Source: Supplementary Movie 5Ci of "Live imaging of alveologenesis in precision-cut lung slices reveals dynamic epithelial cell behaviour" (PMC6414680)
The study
The authors keep 300 µm precision-cut lung slices from young C57BL/6 mice alive in culture and film them for many hours, to see what epithelial cells do while alveoli, the gas-exchange sacs, are forming. Lungs were filled with agarose before slicing, and some may remain in the airspaces.

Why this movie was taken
It is an enlarged 3D view of one region, around an airspace, from a wider field (Movie 5A) of a postnatal day 3 slice, with no inhibitor described. EpCAM-FITC antibody (green) labels epithelial cell membranes; SiR-DNA (magenta) labels nuclei of all cell types, so magenta without green may be other cells. Widefield z-stacks (11 planes, 1 µm apart) were deconvolved and rendered as a volume. Single panel; stacks every 15 min; the printed clock (h:mm:ss) runs from 0:00:00 to 12:45:00. The axes are in µm: the box is just over 100 µm wide, 64.64 µm high and about 10 µm deep.

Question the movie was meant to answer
Do the epithelial cells and the outline of the airspace change over about 13 h and, if so, how?

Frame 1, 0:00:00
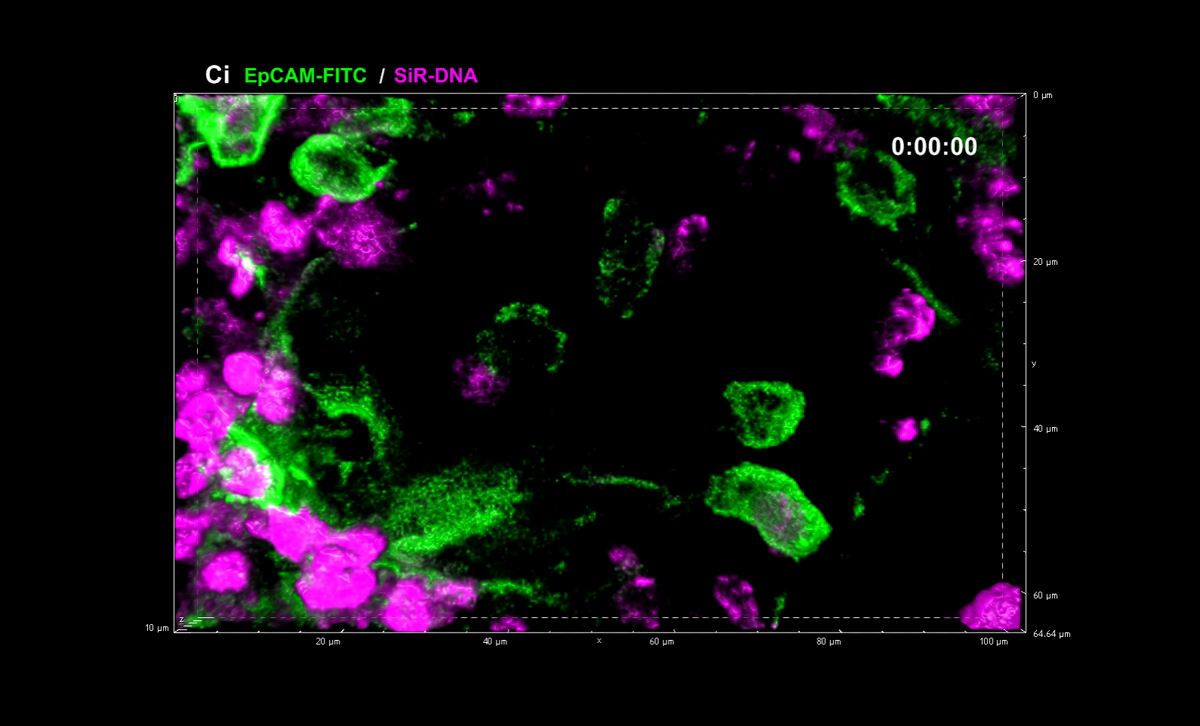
This is the wall of a developing airspace in a postnatal day 3 lung, about when mouse lungs begin dividing simple sacs into alveoli. From other work, flat type I epithelial cells provide the thin gas-exchange surface, while cuboidal type II cells make surfactant and can act as progenitors. Beneath them, fibroblasts and capillary endothelium are thought to build the septa that subdivide the sac. The movie asks whether the epithelium is a passive lining during this remodelling or whether its cells move and change shape, altering the airspace outline.

At the start, the lumen is open and its lining is uneven. One side has a thick wall crowded with nuclei, many without clear EpCAM and so probably mesenchymal, endothelial or blood cells; the opposite side is sparse. Compact cells with strong EpCAM, including a pair at the lumen's margin near the sparse side (one about 9 µm across, the other about 16 by 8 µm), look type II-like, though no subtype marker confirms this. In sorted mouse lung cells, EpCAM is lower on type I cells [PMC5545863], so the thin, weaker strands between compact cells, one of them along the lumen's floor leading toward the pair, could be flattened type I epithelium seen edge-on. The broad stippled patch beside the thick wall is probably a membrane seen face-on, and near it a curved EpCAM edge bulges toward the lumen. Fainter EpCAM outlines within the space may be cells on a wall just outside this 10 µm slab, or detached cells. One frame cannot show which are moving.

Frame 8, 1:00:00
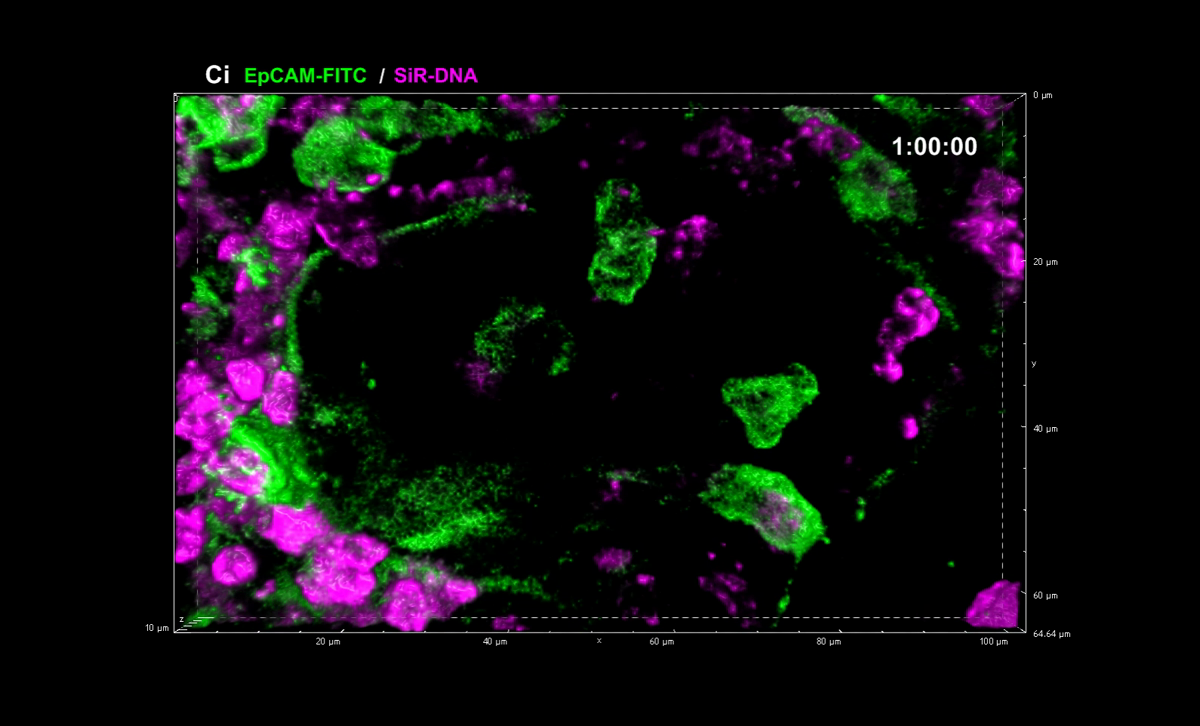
Over this first hour the lining stays in place as a whole, while one epithelial cell changes shape. In the pair at the lumen's margin, the smaller cell goes from rounded to three-cornered, mostly within 30 minutes, and draws out one corner by a few µm, away from its partner. The partner keeps its form and nuclear position, so this is probably local actin-driven protrusion and cortical tension, although a different optical section through the cell could contribute.

Other changes fit a small shift in depth. Two cells near the upper wall turn from hollow rings into filled membrane patches, and the elongated cell within the space gains EpCAM outline, supporting the idea that it sits on a wall just outside the slab. The thin strands beside the thick wall also become more continuous, with one newly visible, so new epithelial spreading cannot be claimed. The curved edge breaks up and fades, by retraction or by leaving the slab. The crowded nuclei of the thick wall barely move.

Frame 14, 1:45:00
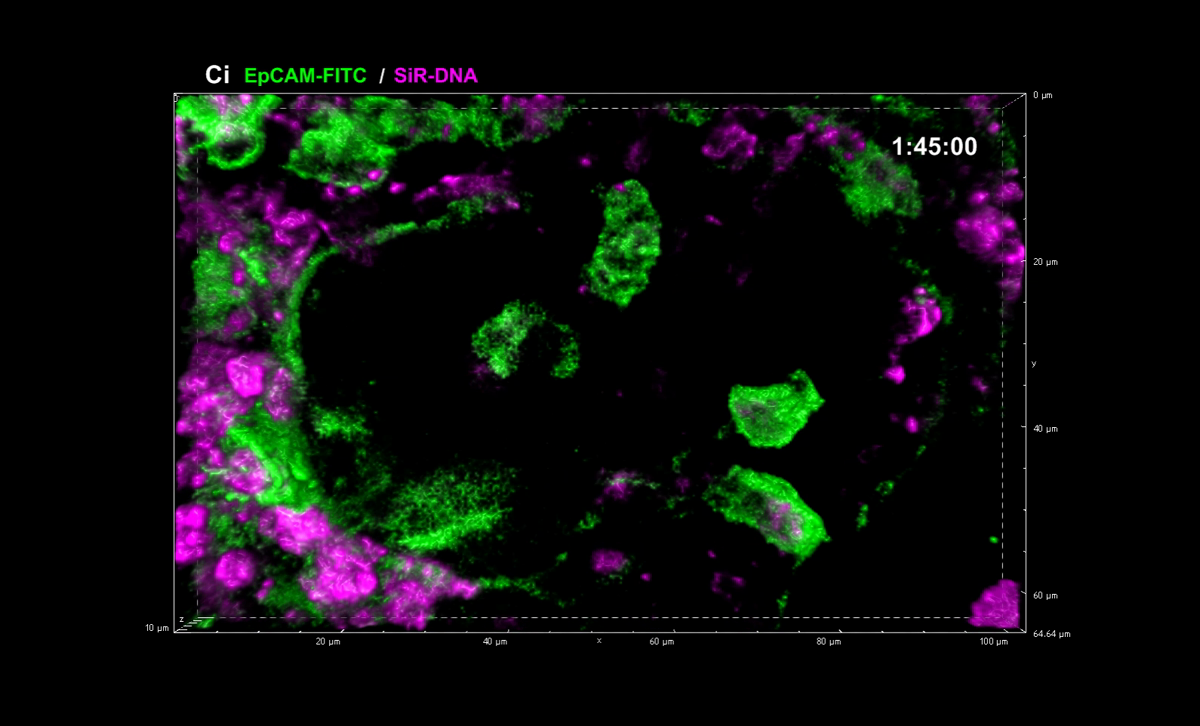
The airspace keeps its outline over these 45 minutes, while the smaller cell of the pair reshapes again. Its tapered end facing the partner broadens into a rounded base, mostly in the last 15 minutes, while the far corner persists as a narrower point. Faint SiR-DNA signal also appears inside it, so the section may now pass nearer its nucleus and some of the new shape may come from depth. The partner barely alters in the same slab, which still favours some local cortical remodelling, but the evidence for active protrusion is weaker than I suggested.

Along the thick wall, the two thin EpCAM strands now almost join into one curved lining, probably a flattened epithelial sheet facing the lumen. Meanwhile the cells within the space fill with EpCAM, a patch emerges inside the thick wall, and several of its nuclei become dimmer or patchier. Such scattered changes without displacement of the lumen border fit continued slow movement in depth better than epithelial spreading.

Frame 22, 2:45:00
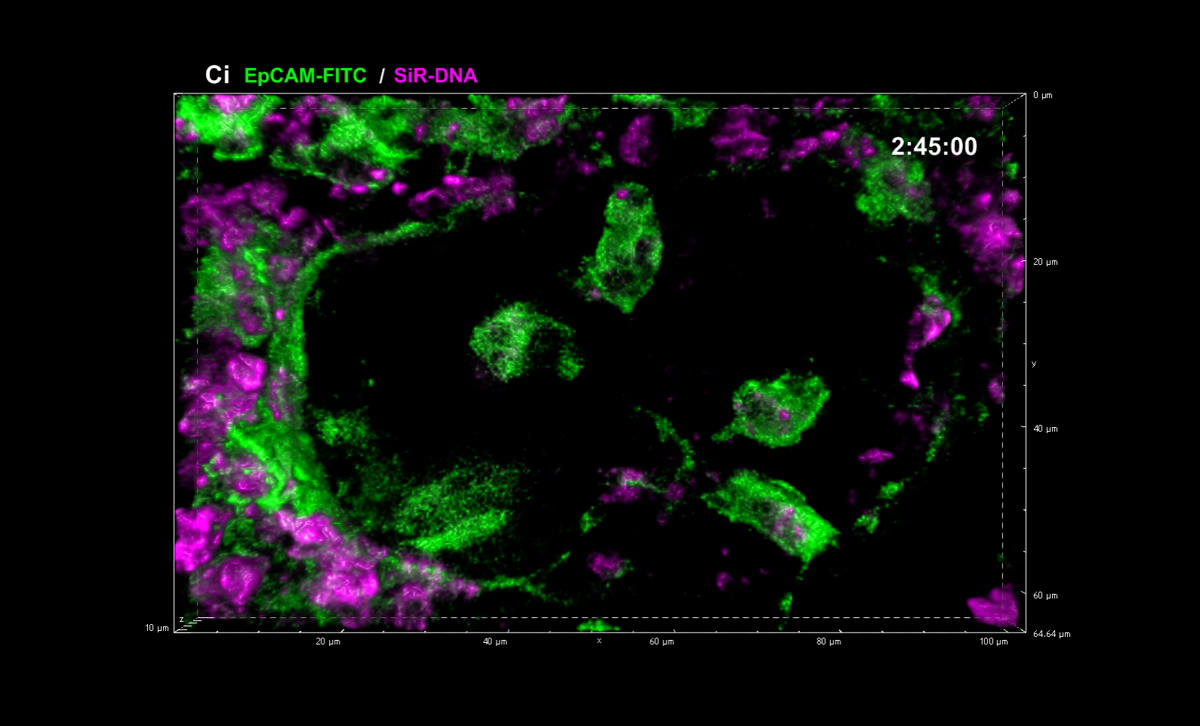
A thin EpCAM-positive projection now rises from the floor of the sac into the lumen beside the cell pair, as an early septum might. Only fragments mark its position at 1:45; two pieces stand there by 2:15, and by 2:45 they form one slanting ridge about 9 µm tall, rooted where the thin floor lining meets the pair. Flattened epithelium may be extending inward, but a ridge of this height appearing within an hour, while EpCAM also fills in elsewhere, fits an existing thin fold entering the slab equally well. The two strands along the thick wall meanwhile join around the corner into one band, and broken lines along the sparse wall lengthen. The lumen border there stays put and SiR-DNA signal shifts within many cells, so slow depth movement is probably exposing existing lining, perhaps flat type I cells between compact ones.

The smaller cell of the pair also changes: by 2:00 it has a narrow process at its base, directed toward the new projection, which persists through 2:45, while its far corner blunts into a rounded lobe. A protrusion on one side with retraction on the other would suit active cortical remodelling, but its nuclear signal also strengthens, so a different section remains possible. The partner stays in place, its outer end slightly more drawn out.

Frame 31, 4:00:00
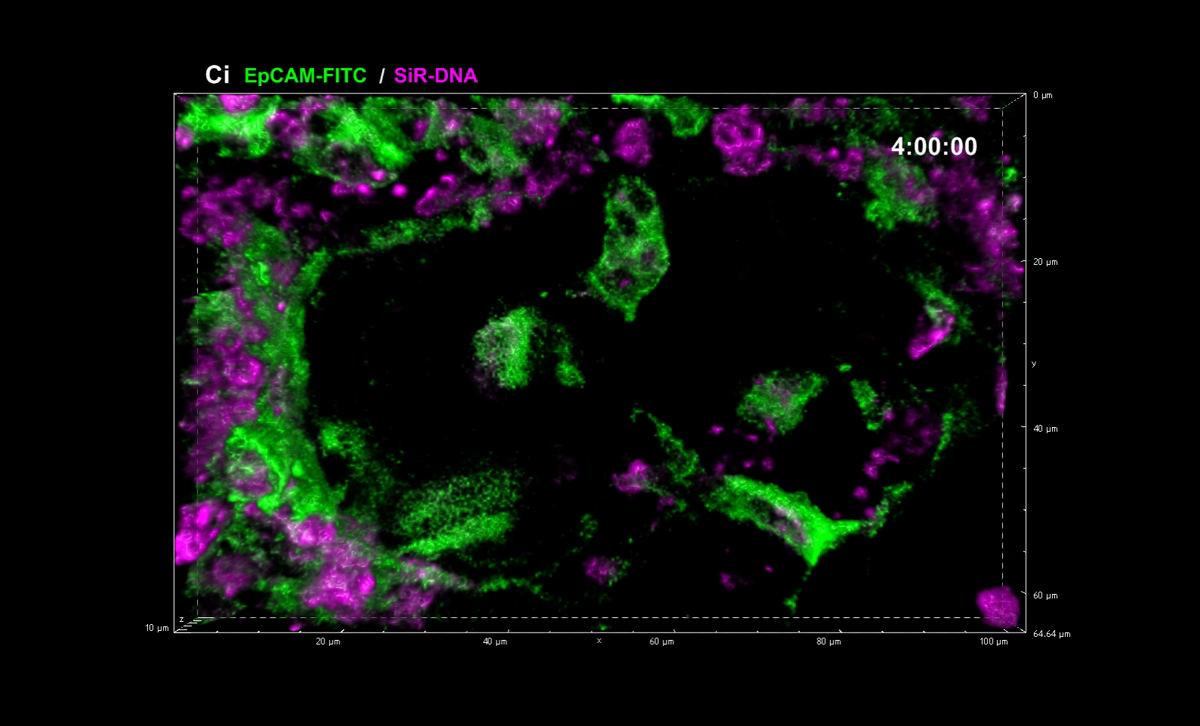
The lining joins up around a compact epithelial cell: the larger cell of the pair, until now the steadier one, gains an EpCAM-rich arm about 6 µm long at its outer end between 3:00 and 3:30, when the arm first meets the broken strand along the sparse wall. EpCAM is concentrated at its base through 4:00. The cell body stays in place, so this could be local protrusion or tightening of a contact with flat neighbours, though an existing thin extension entering the slab would look similar. At the cell's other end, the projection into the lumen persists but does not lengthen; it stays about 9 µm tall while its EpCAM profile thickens. A stable tip argues against continuous ingrowth at this stage.

The smaller neighbour loses its basal process by about 3:15, then shrinks by more than a third and fades by 4:00, while a separate EpCAM fragment and scattered SiR-DNA signal appear nearby. It is probably leaving the slab, which weakens my earlier case for active remodelling there. Nuclei sharpening along the upper wall while a large thick-wall nucleus fades also fit depth movement, as does the corner lining thinning to a near-gap after looking continuous. The lumen border barely shifts.

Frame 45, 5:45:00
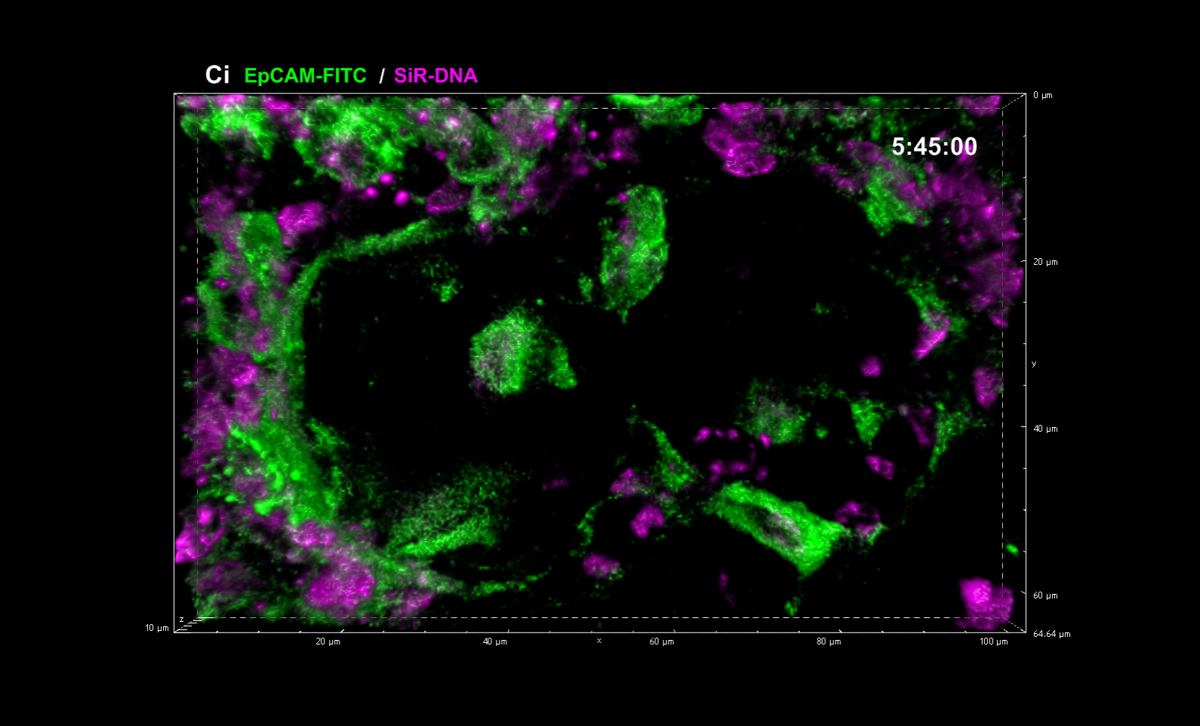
The base of the projection broadens as if other cells were joining its root: from about 4:15 an EpCAM arc loops from its foot to the floor of the sac, and by 5:45 a nucleus lies inside the loop. This could be epithelium folding around a mesenchymal or capillary core, as a septum is built, or a small neighbouring space coming into view. The projection's tip does not advance.

The larger cell of the pair gradually loses its outer arm. The arm is longest around 4:30, shortens from 4:45 and is a stub by 5:30 to 5:45, with SiR-DNA-labelled bodies where it had been and beads of EpCAM still pointing to the sparse wall. Retraction through cortical tension is possible, but the EpCAM outline also encloses a clearer nuclear region, suggesting a more central section. A second, slender process running from this cell away from the lumen, visible on and off since the first hour, stays attached.

The corner lining closes again by 4:30 and stays continuous through 5:45 as an EpCAM band about 2 µm thick. A gap that comes and goes without the lumen border moving supports a persistent thin epithelium, probably type I, drifting through the slab rather than a break and repair. An EpCAM fragment appears near the corner from 5:00, perhaps another cell edge entering the slab.

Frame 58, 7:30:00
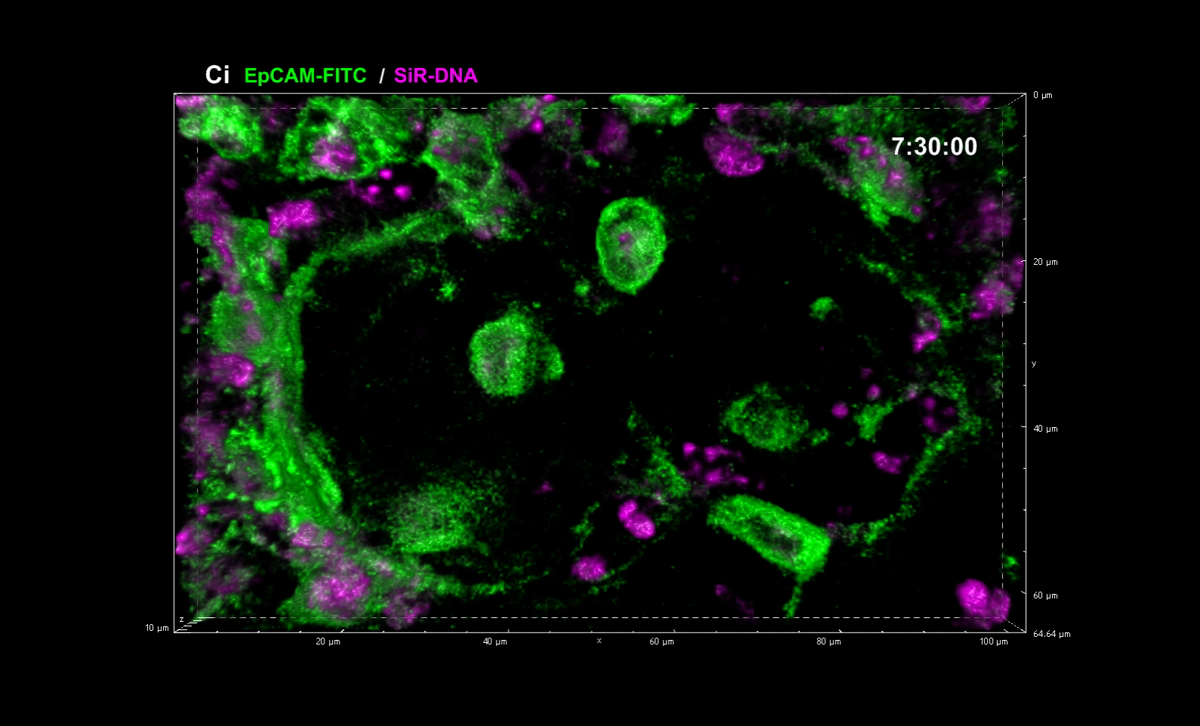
The elongated epithelial cell within the airspace becomes a compact oval. Its EpCAM profile shortens from about 15 to 12 µm, mostly between 6:30 and 7:00, then resolves by 7:15 into a membrane ring around central nuclear signal. Its nearest neighbour in the space barely changes, which favours a local event, perhaps lost attachment and cortical rounding. A more central section or a turn of the cell could also give this ring. No condensed chromosomes are visible to suggest mitotic rounding. The smaller cell of the pair, which had almost vanished, returns as a broader, patchy EpCAM outline from about 6:30 without having moved, so its earlier fading was probably departure from the slab rather than cell loss.

The sparse wall's lining becomes an almost continuous EpCAM strand by 6:15 and strengthens by 7:00, when it runs close to the outer corner of the box-like cell, so the link seen earlier is restored as a thin line without a thick arm. The box-like cell keeps its slender process away from the lumen, about 5 µm long and now thicker, which makes a lasting attachment more likely than a new protrusion. The projection into the lumen persists with a broad, frayed base and a fainter tip.

Along the thick wall, the EpCAM band broadens into parallel strands as nearby nuclei fade, probably through depth drift. The lumen border holds.

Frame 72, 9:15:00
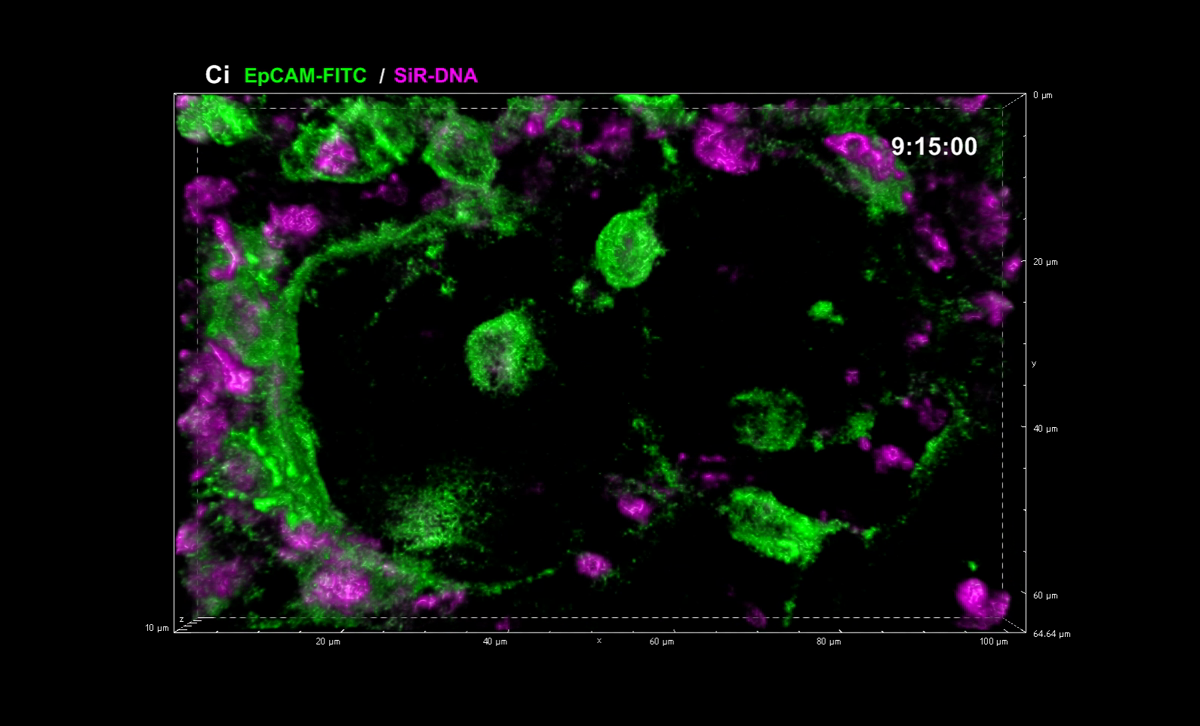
A second thin EpCAM strand appears beneath the oval cell, in line with the projection rising from the floor, so the sac begins to look partly subdivided. It is a row of beads at 8:15 and spans about 6 µm at 8:30, leaving a gap of roughly 4 µm to the lower tip; by 9:15 it has faded to scattered beads. Two opposed projections growing toward each other would build a septum. However, the lower tip stays at about the same level, and the upper strand appears along its length rather than lengthening from one end, which better fits an existing thin sheet crossing the slab; extension between stacks is still possible.

The oval cell's body shrinks from about 12 to 10 µm, becomes filled with EpCAM as its nuclear signal fades, and gains a stubby projection toward the upper wall, hinted at by 8:15 and clear by 9:00. The box-like cell also loses its clear nuclear region. Both cells changing from ring to filled patch suggests that the slab is leaving their centres, which weakens my earlier idea of rounding after lost attachment. The box-like cell's slender process thins and is interrupted around 8:45 to 9:00, and by 9:15 a short arm points again toward the sparse wall, whose lining has become patchier.

The thick-wall lining stays continuous as nuclei behind it brighten, so depth drift still explains much, though local membrane remodelling remains possible.

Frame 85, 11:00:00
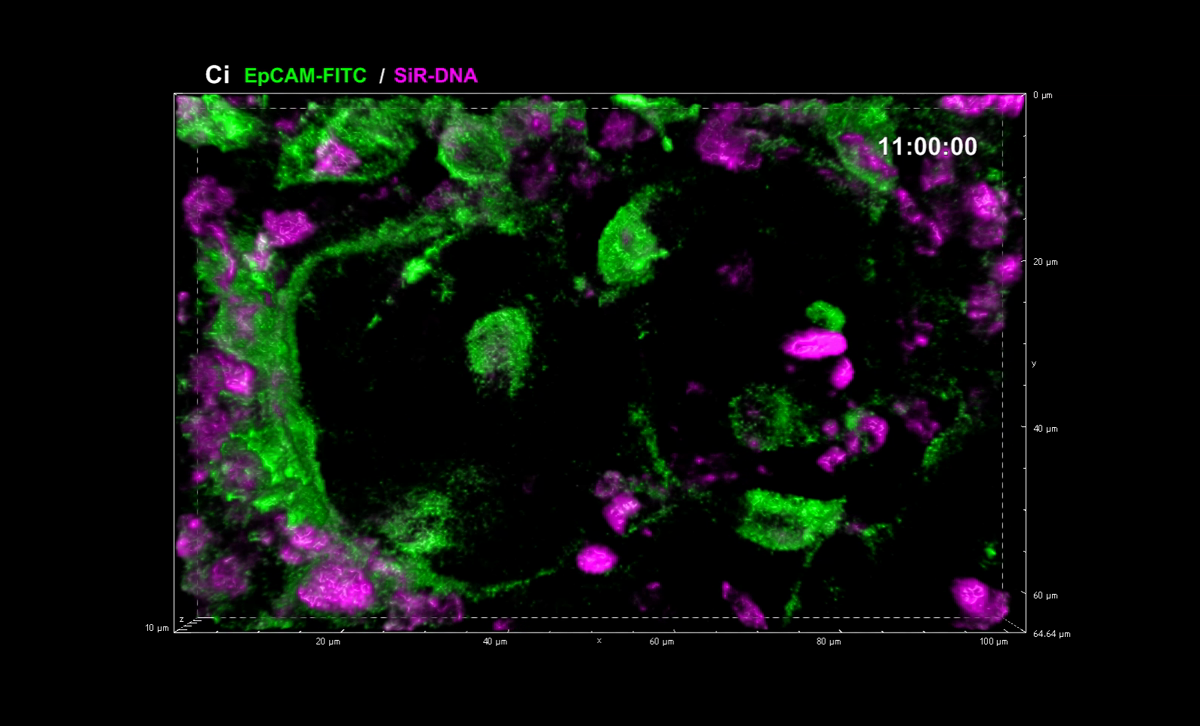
The sac is now almost divided in this slab. From 10:00 to 10:45 the projection from the floor and the strand beneath the oval cell line up as one beaded EpCAM partition about 20 µm long, the gap between them falling to about 1 µm. The lower ridge is only 1 to 2 µm taller than before, so most of the closure comes from the upper strand. By 11:00 the upper part has faded again while the lower ridge remains. This could be thin epithelium meeting to form a septum. It could equally be an existing wall drifting through the slab: deeper three-dimensional imaging of mouse lung slices found no septa growing in to divide airspaces, and apparent septal tips proved to be parts of mesenchymal rings [PMC11949025].

Several SiR-DNA-bright nuclei also appear between 9:15 and 10:00, one small body lying on the partition. A dense rod-shaped nucleus beside a small EpCAM-positive body, faint at 9:45, grows to about 7 µm long; it could be a metaphase plate seen edge-on, but it has no clear EpCAM outline and no separation is seen by 11:00, so a condensed dying nucleus or a cell entering the slab fits as well. Near the sparse wall, other nuclei change shape between stacks, one becoming curved; these are possibly motile leukocytes.

The oval cell lengthens to about 14 µm as its projection broadens toward the upper wall, though its reappearing nuclear signal indicates a changed section. The box-like cell becomes more compact and regains a hollow centre.

